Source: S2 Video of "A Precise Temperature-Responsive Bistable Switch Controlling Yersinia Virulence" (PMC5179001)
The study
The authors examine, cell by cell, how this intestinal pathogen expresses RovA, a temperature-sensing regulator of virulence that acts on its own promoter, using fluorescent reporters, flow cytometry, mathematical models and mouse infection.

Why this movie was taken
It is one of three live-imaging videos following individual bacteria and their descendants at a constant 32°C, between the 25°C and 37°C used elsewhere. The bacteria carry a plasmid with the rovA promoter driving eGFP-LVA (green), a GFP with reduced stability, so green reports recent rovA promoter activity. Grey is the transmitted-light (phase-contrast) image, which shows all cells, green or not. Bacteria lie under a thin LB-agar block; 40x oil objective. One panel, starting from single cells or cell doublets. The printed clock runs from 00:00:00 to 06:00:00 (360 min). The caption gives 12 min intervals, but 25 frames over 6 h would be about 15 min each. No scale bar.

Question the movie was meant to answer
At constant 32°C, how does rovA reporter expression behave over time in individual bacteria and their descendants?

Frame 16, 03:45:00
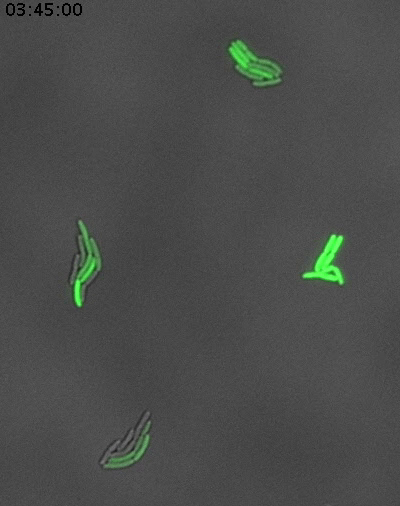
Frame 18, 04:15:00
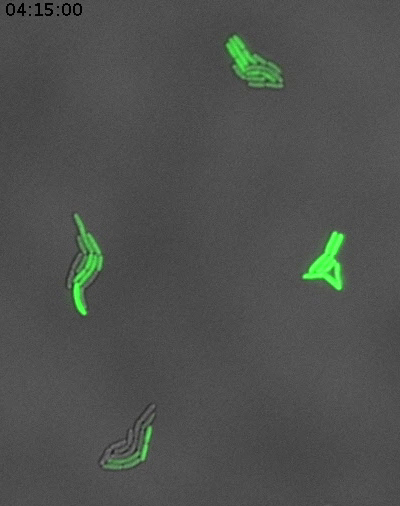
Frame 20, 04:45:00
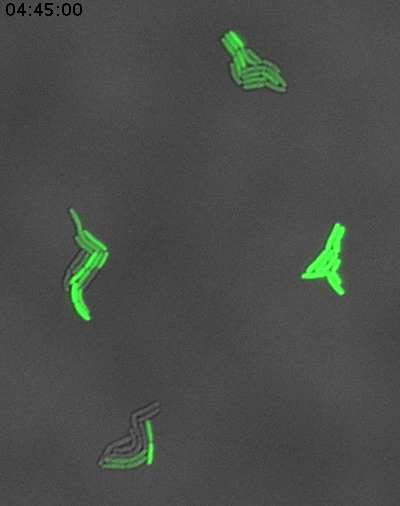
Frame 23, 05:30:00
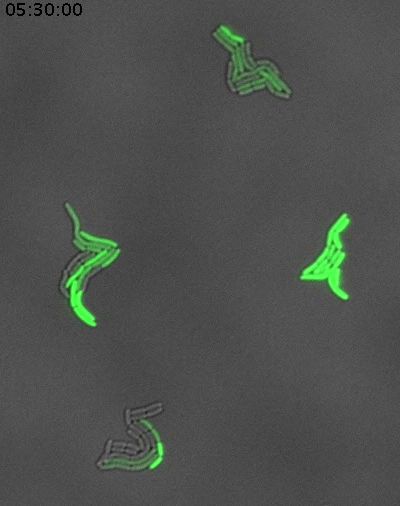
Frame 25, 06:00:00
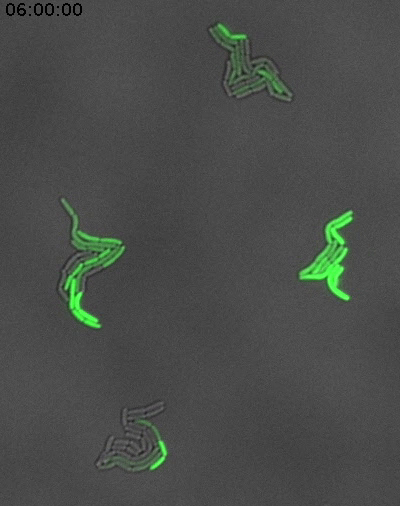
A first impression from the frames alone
Reporter loss in the bright lineage seems to follow position or pole class, not nearest kinship. Seen in frames: at 02:00-02:15 each founder half contributes one of two parallel rods. Near 03:30 both rods notch at about the same level, giving a tip pair and a middle pair. From about 05:15 the middle rods fade side by side, while the tip pair stays strong. Inference: if this lineage is right, cells from different founder halves share the loss, while their end-to-end sisters do not share it. Inheritance of RovA or plasmid alone predicts that sisters should match better. Pole age, time since birth, or an interior microenvironment (oxygen, nutrients, contact) could set when the loop fails. The left-hand arm also fades partly while the opposite arm stays bright, so neither edge position nor pole age explains everything. One family, 15 min sampling and saturated signal make this tentative.

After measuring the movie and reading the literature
Fading crosses founder halves, but sisters still match
In one small family of Yersinia, three of eight branches drawn from both founder halves lost a green virulence-gene signal, but the newest sister cells still tended to match and a second movie lost signal by whole sub-family, so neither position nor the age of the cell's ends is shown to set the loss.

The needed tests come first. A claim about pole age or position requires many independently tracked families without clipping; it could not be run here. The pole test that could be run came out non-significant (p=0.125, four pairs), and the kinship test on the newest cells came out against the claim.

The observation is partly real. Traced by eye in the phase image, the bright founder divides and folds, giving two side-by-side rods by 02:15, one from each half; both notch near 03:30. From about 05:15 rods in the middle block dim. By 06:00, 3 of 8 third-generation branches have clearly faded: the left-file base (206, 216), the right-file base (187, 239) and the inner right-arm branch (200, 216). They come from both founder halves. One branch, the left tip, fades partly (231-238), and four stay near 255. So the tip pair does not uniformly stay bright.

Position does not sort them: the dim left base is on the free edge, and the inner right-base daughter outshines its sister. Pole class sorts three of four pairs; the fourth newest-pole branch never leaves the ceiling.

Kinship depends on depth. The eight branches show no sister likeness (77% of pairings are as alike or more), but the six fourth-generation sister pairs are closer than about 95% of random pairings, with the caution that some may be halves of one undivided rod. Thus loss started in separate branches and then tended to be shared by daughters.

S1 gives the clearest comparison: 2 of 2 traced losses follow sub-families (109/106 against 156/153; later 90-135 against 155-160), although four cells allow no strong statistics. S3 had no traced loss. In the left family of the main movie one first-septum-pole cell turns on first and its cousin follows weakly (18.8 against 95-100); in the lower-right family one of four cells leads (17.5 against 4.5-8.3).

Evidence against my reading: the third-generation result, the three-of-four pole pattern, and a late fall in summed green in all four families, which may mean a shared decline. Clipping reaches 743 pixels by frame 21, hiding fade order.

Seen: loss in branches of both halves in one family. Untested: why. The paper reports reversible switching at 2-3 h and models it as stochastic; Fig 1E shows S1 only. Nearest paper opened is the source itself. I judge this most likely ordinary switching with short family memory; a pole-age bias is unlikely on this evidence.

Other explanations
1. Pole class (newest-pole branch loses first): about 12%. For: older-pole sister brighter in 3 of 4 pairs. Against: L-in is newest-pole and stays at 255; p=0.125; in the first S1 loss both pole classes fade equally (109 and 106). Known E. coli asymmetry has more expressed GFP in new daughters, the opposite sign.
2. Interior microenvironment: about 5% as main cause. For: R-in and TRbase lie inside. Against: TLbase fades on the free edge; TRbase's inner daughter is brighter than its sister (239 vs 187); in S1 the surviving bright file is inside and the edge files fade. Distance from the edge was judged by eye, not measured.
3. Shared late decline (culture age, bleaching, slow temperature or focus change): about 15% as main driver, possibly a contributor. For: summed green falls late in 4 of 4 families: N from frame 20, S and W and B from frames 23-24. Against: it does not choose which rods fade, and the S3 bright families keep brightening to 05:48 (by eye); shuttered exposure and focus lock. Bleaching was not measured.
4. Plasmid loss: about 3%. Carbenicillin in the pad. Not directly tested; individual off-on reversals were not tracked.
5. Display, overlap or tracing error: about 5%. Clipping and glow raise crowded rods and cannot make dim ones, but a tracing error could change which branch is dim; swapping TRbase and R-in leaves the sister test unchanged.

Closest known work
Nearest: PMC5179001 (source, opened): same system and videos; reports reversible ON/OFF switching in lineages. Left as new: only a count in one family, that 3 of 8 branches from both founder halves fade.
PMC11578582 (opened, passages): E. coli new daughters hold more ribosomes and, in its cited earlier work, more GFP. Same: pole class can bias expression. Differs: opposite sign, no bistable switch.
PMC7909444 (opened, passages): Salmonella SPI-1/flagellar ON cells switching OFF on agar pads. Differs: no pole or kinship test in the passages read.
PMC4138020 (opened, passages): bistable ttss-1 time-lapse and survival; no pole analysis in the passages read.
PMC2393751: tried, not in the open collection; known only as a title in a reference list.
PMC7031267: abstract only; stochastic sigmaB pulsing in biofilms.

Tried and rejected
Fading rods form one sub-lineage: rejected for this family (TLbase from L', TRbase and R-in from R'). 'Not nearest kinship': not upheld, since fourth-generation sisters match (5.3%). Interior position as a rule: rejected by TLbase and by S1. Pole class as a rule: not supported. My earlier statement that the two left-family cousins were both first to turn on was too strong; measured, one is clearly on and the other follows weakly. My earlier use of 51% understated nothing about likeness: 51% of pairings were as different or more, 77% as similar or more. At frame 11 in the lower-right family one of the four cells leads (17.5 vs 4.5-8.3), so sisters there differ at first; the clade pattern appears later, by eye. Green excess is blurred by chroma subsampling, so raw green was preferred. Splice, drift or focus jumps: background steady from frame 2.

